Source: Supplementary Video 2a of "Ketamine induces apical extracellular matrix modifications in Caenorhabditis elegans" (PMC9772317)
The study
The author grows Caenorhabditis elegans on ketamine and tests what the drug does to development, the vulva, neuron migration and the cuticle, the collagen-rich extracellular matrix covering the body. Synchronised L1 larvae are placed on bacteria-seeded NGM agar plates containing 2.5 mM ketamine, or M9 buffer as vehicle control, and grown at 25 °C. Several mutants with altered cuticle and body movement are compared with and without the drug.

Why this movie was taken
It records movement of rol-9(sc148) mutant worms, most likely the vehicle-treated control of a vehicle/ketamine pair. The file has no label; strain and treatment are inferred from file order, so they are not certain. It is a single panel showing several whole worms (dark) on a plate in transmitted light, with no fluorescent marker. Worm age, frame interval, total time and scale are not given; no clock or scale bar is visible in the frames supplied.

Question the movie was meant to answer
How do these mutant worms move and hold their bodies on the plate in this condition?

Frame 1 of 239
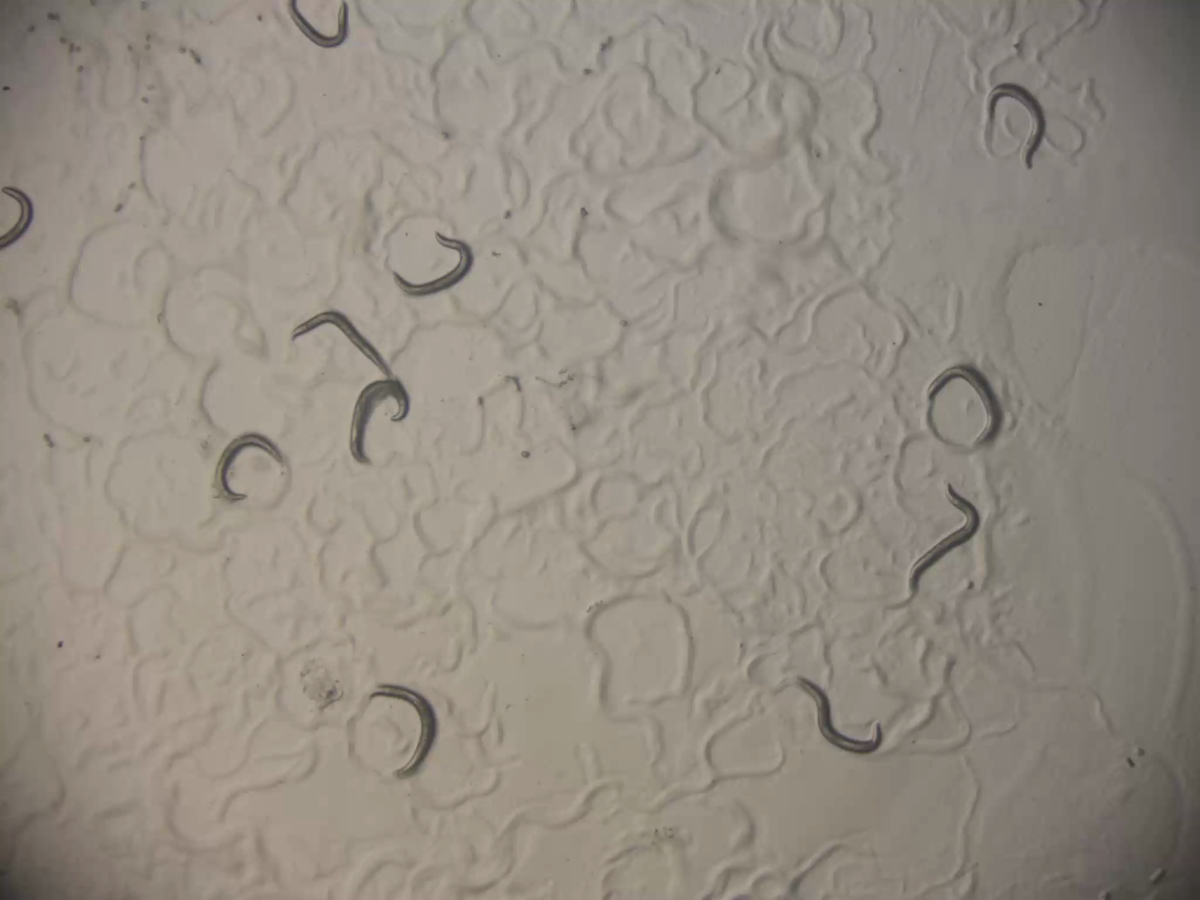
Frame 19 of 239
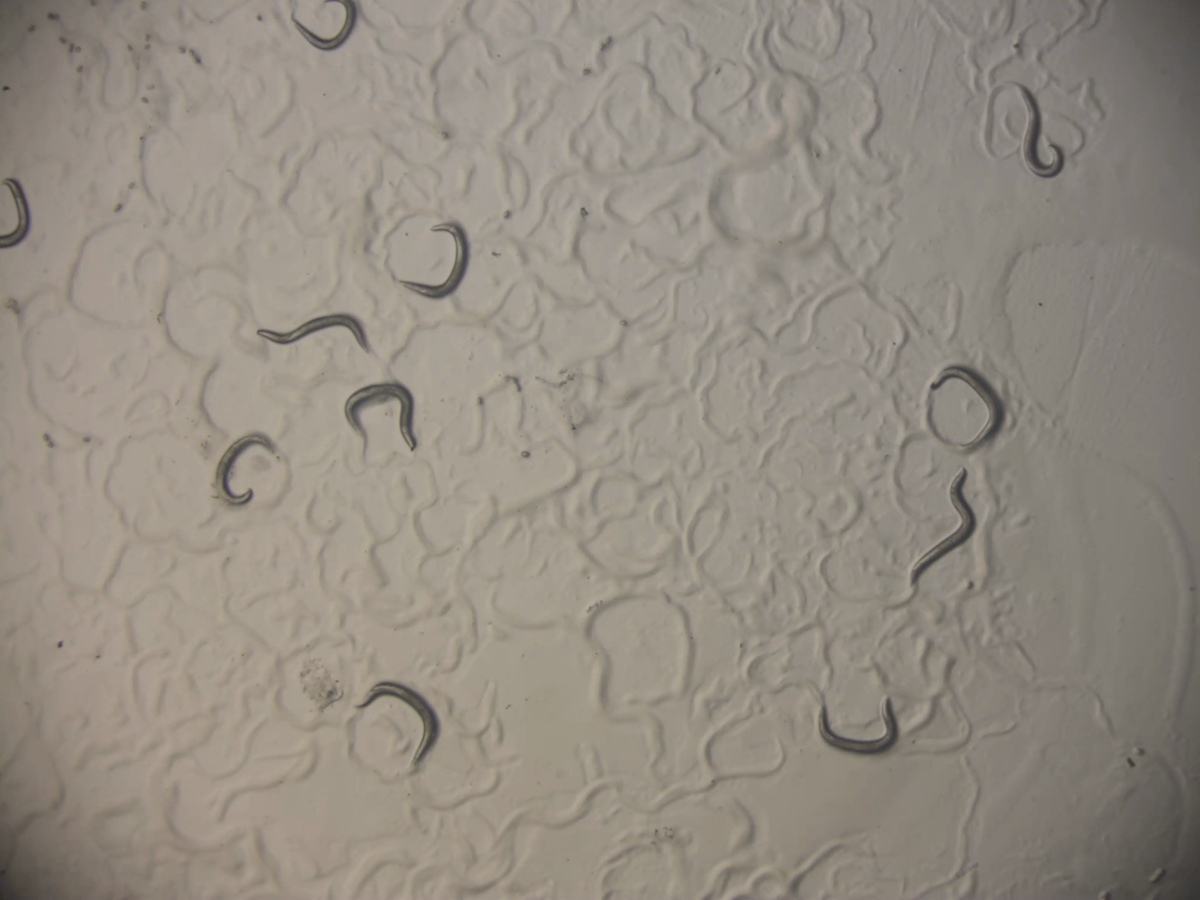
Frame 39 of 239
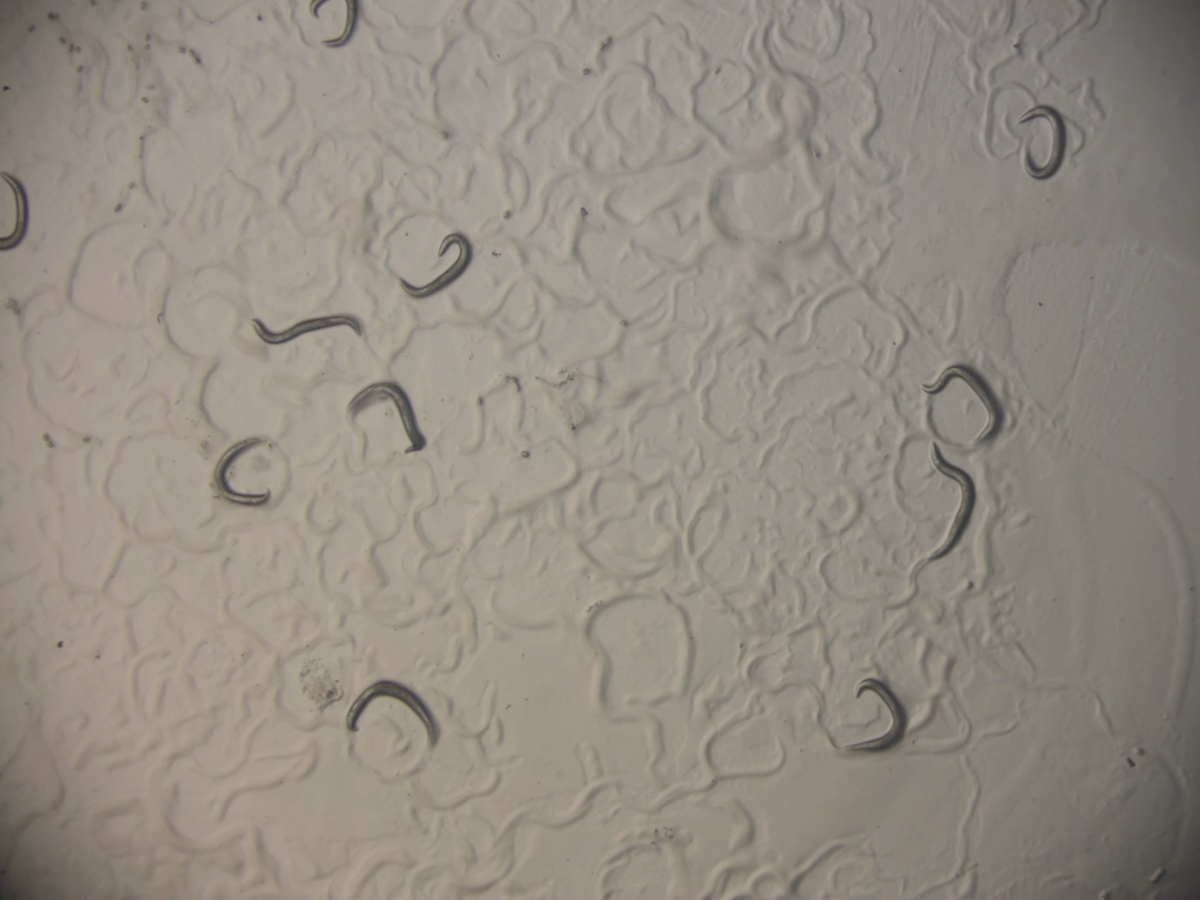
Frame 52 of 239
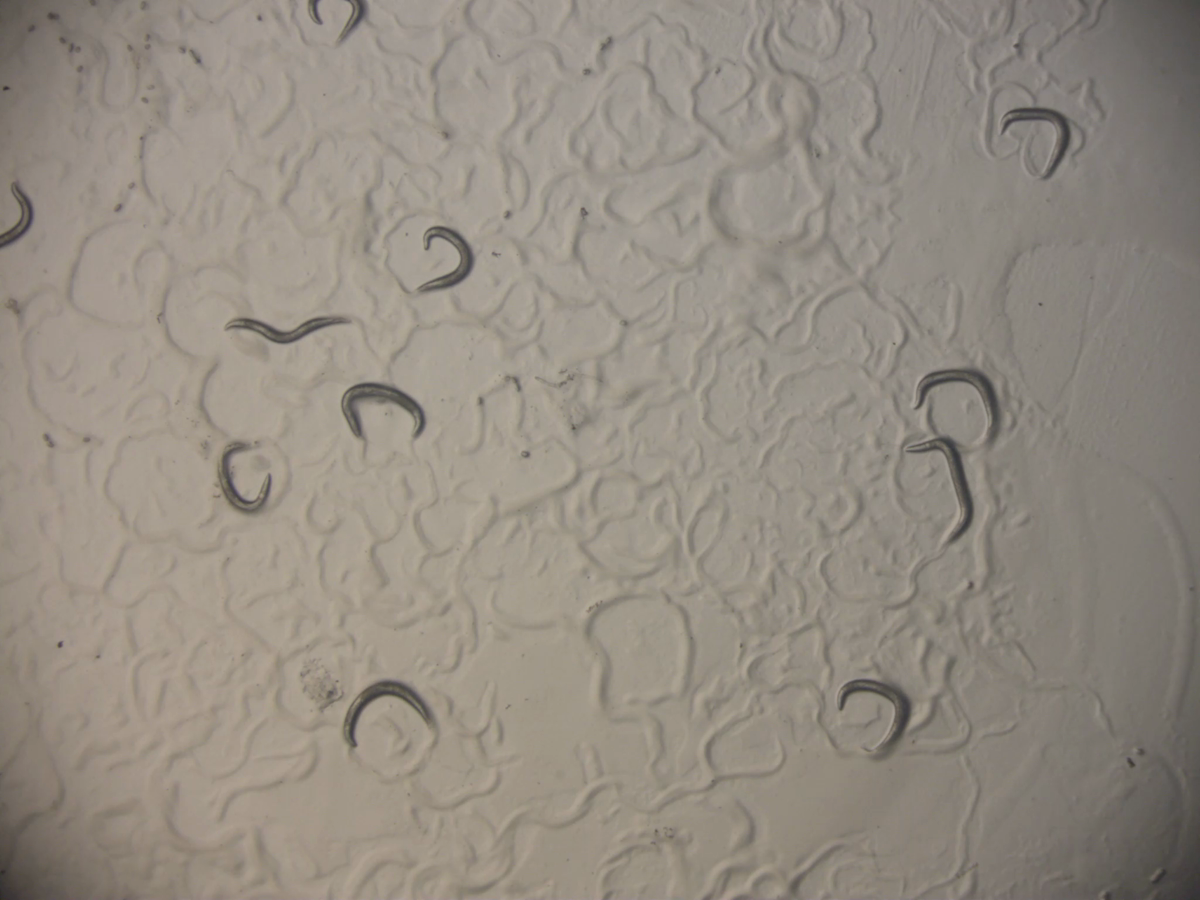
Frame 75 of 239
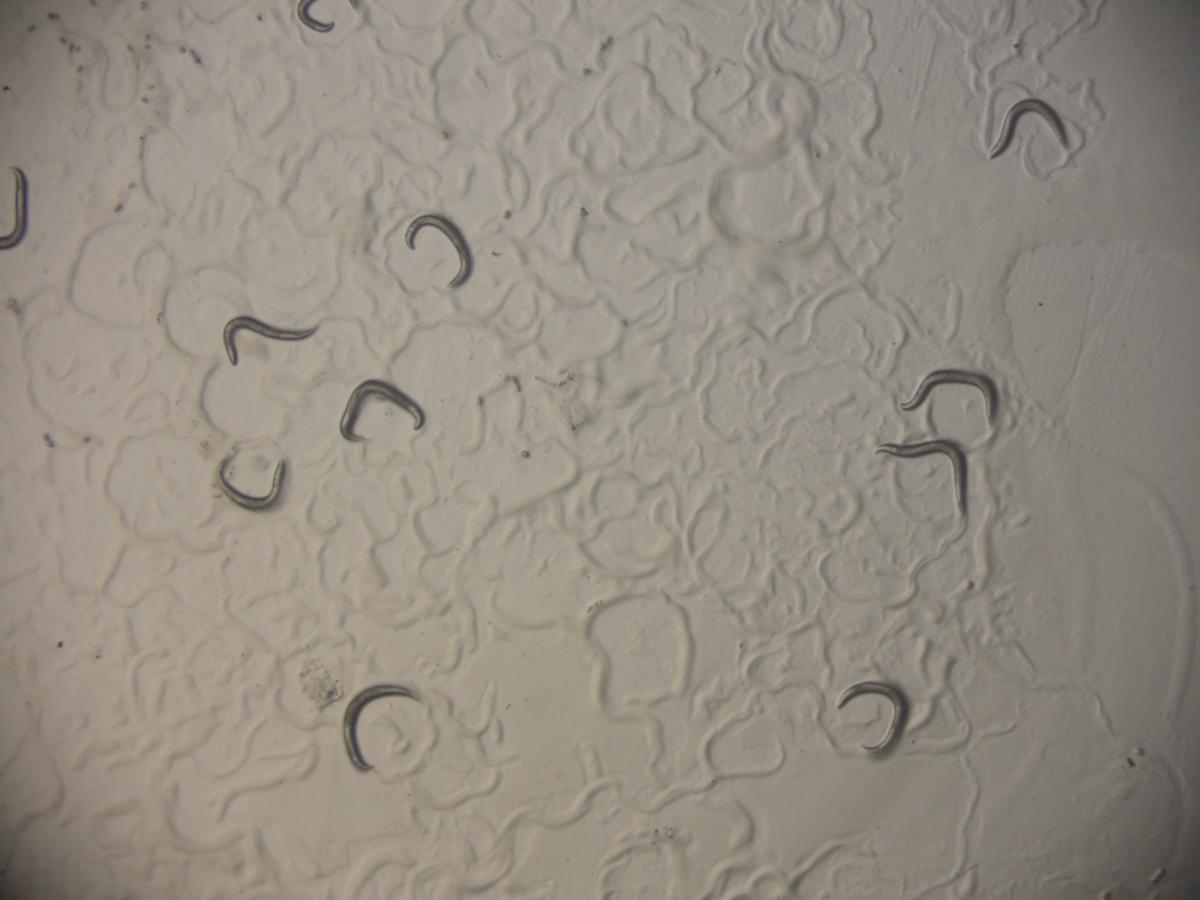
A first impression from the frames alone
Trains of same-sided bends travel rearward with no opposite bend between them. Seen: both worms advance around complete rings while smooth arcs and sharper corners succeed each other along the body, all counterclockwise as viewed. Opposite bends are almost confined to brief tip swings. Established: flat crawling needs alternating dorsal and ventral contraction, so opposite bends should follow each other. Inference: if the body rolls about half a turn per half undulation cycle, alternating dorsal and ventral contractions would all appear on the same side of the path. The alternative is a strongly biased, non-alternating motor pattern in a body that does not roll. Either would be informative, and the movie cannot separate them.

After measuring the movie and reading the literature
Circling roller worms bend only one way
In a movie of twisted-skin mutant worms, two of nine tracked worms crawled in circles while every mid-body bend pointed to the same side, without the opposite bends normally seen between them; the movie cannot show whether the body turns over between bends.

What is seen is firm; its cause is untested. The test that would settle it, following one side of the body through several bends, cannot be done here, and my substitute tests were negative or confounded.

Ordinary crawling alternates dorsal and ventral contractions, so left and right bends follow one another. I traced midlines and plotted curvature against time for nine worms. In 2 of 9, the lower-left and small-ring worms, mid-body curvature never changes sign in 239 frames. Separate bends, 16 and 13 of them, travel tailward every 14.3 and 17.9 frames on average. Opposite curvature is confined to head swings. A third worm behaves alike only in frames 31-186. Of the other six, five show 11-65% opposite curvature and one 1.7%, so this is not true of every worm, but it shows that the method detects opposite bends.

One-sided worms also occur in the rol-6 vehicle-like movie (10 of 19 tracks), in none of 5 tracks of its ketamine-like partner, and in 2 of 11 tracks of the rol-9 ketamine-like movie. This matches the paper's partial suppression of rolling. Treatments are inferred.

The paper says that these mutants roll. Half a turn per bend would place dorsal and ventral bends on one side. For this, same-sided bends are spaced 0.51-0.62 body lengths, like the mostly opposite bends of one sibling (0.58). Against it, a second sibling gives about 0.84, and alternating worms in the rol-9 ketamine-like movie look more closely spaced. Body texture matched better two bends later than one in the lower-left worm only; 3 of 4 worms showed the reverse, and mirrored matches never won at one bend. No sideways drift was found, though without a positive control. Alternation of long and short intervals failed the timing-jitter null. Curvature minima well above zero also call for a constant bias. I therefore put half a turn per bend at about 0.4 and a biased, non-alternating pattern at about 0.35. The first reader was right that the movie cannot separate them.

The source's Figure 7 and Supplementary Figure 1 show circling and twisted muscle rows, not bend sequences. The nearest opened paper attributes rol-1 gyration to sinusoidal motion along the short body axis. What remains new is a kinematic detail of a known behaviour.

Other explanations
1. Biased, non-alternating bending without a half-turn per bend: constant one-sided curvature plus a travelling wave too small to reverse it (about 0.35). For: wave minima clearly above zero (1.8 LL, 2.6 ring); texture recurs unmirrored once per bend; a spacing of 0.5-0.6 body lengths is not far from a full wavelength in ordinary crawling (established knowledge). Against: an interval of 14-21 frames would then be a whole cycle, against roughly 70-80 frames in the two alternating siblings, which move differently and may simply be slower.
2. Rolling at another rate, or anterior and posterior rolling differently, with a passive curve from the twisted cuticle (about 0.2). For: helical muscle rows in rol-9. Not testable at this resolution.
3. Guidance by the worm's own groove as the main cause (about 0.05). For: both worms retrace rings. Against: a groove does not explain discrete bends moving down the body. Not tested separately.
4. Segmentation, splice or codec artefact: rejected.

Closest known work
PMC7341120 (opened, passages; nearest): states that helical twisting of the rol-1 cuticle shows as sinusoidal motion along the short axis of moving animals and consequent gyration on agar; it also tracks rollers. Same: circling tied to body twist and motion in an unusual plane. Differs: another gene and handedness; in the passages read there is no sequence of same-sided bends and no roll per bend.
PMC9772317 (source, opened): same strain, rolling and circling; no bend sequence.
PMC3391229 (not opened, abstract in search): wild-type curvature waves; no rollers.
PMC5384828 (not opened, abstract): 180-degree flips in larval sleep; different behaviour.
PMC13370748 (not opened, abstract): unrolling rol-6 strains; no kinematics in the abstract.
Left as new: only the measurement that circling worms propagate separate bends of one sign. Classic roller papers outside the open collection were not read, so absence from print is not established.

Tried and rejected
- Sideways drift of straightened body texture as a roll readout: best shift zero or within 0.5 px in nearly all tracks (-1 px at lag 4 in one short track). No positive control, and compression and fixed shading dominate, so it is not a valid negative.
- Texture recurrence, plain and mirrored: period-two pattern in LL only (1 of 4). Mirrored exceeds plain at long lags (LL at 5 bends, 0.276 vs 0.189), which may reflect ring position and shading. Mirrored peaks also appear in an alternating sibling and in a ketamine-like worm, so bending itself alters the image.
- Alternating long and short bend intervals: LL p 0.039 by permutation, 0.126 against timing jitter; ring anterior 0.031 and 0.10; lower right-hand 0.029 and 0.15; one rol-6 track of 6 gave 0.016 and 0.06. None passed the jitter null at 0.05, other body windows failed, amplitude never alternated, and many tests were run. Dropped.
- Uninformative strip picture; script without output rerun; first segmentation of the rol-9 ketamine-like movie redone.

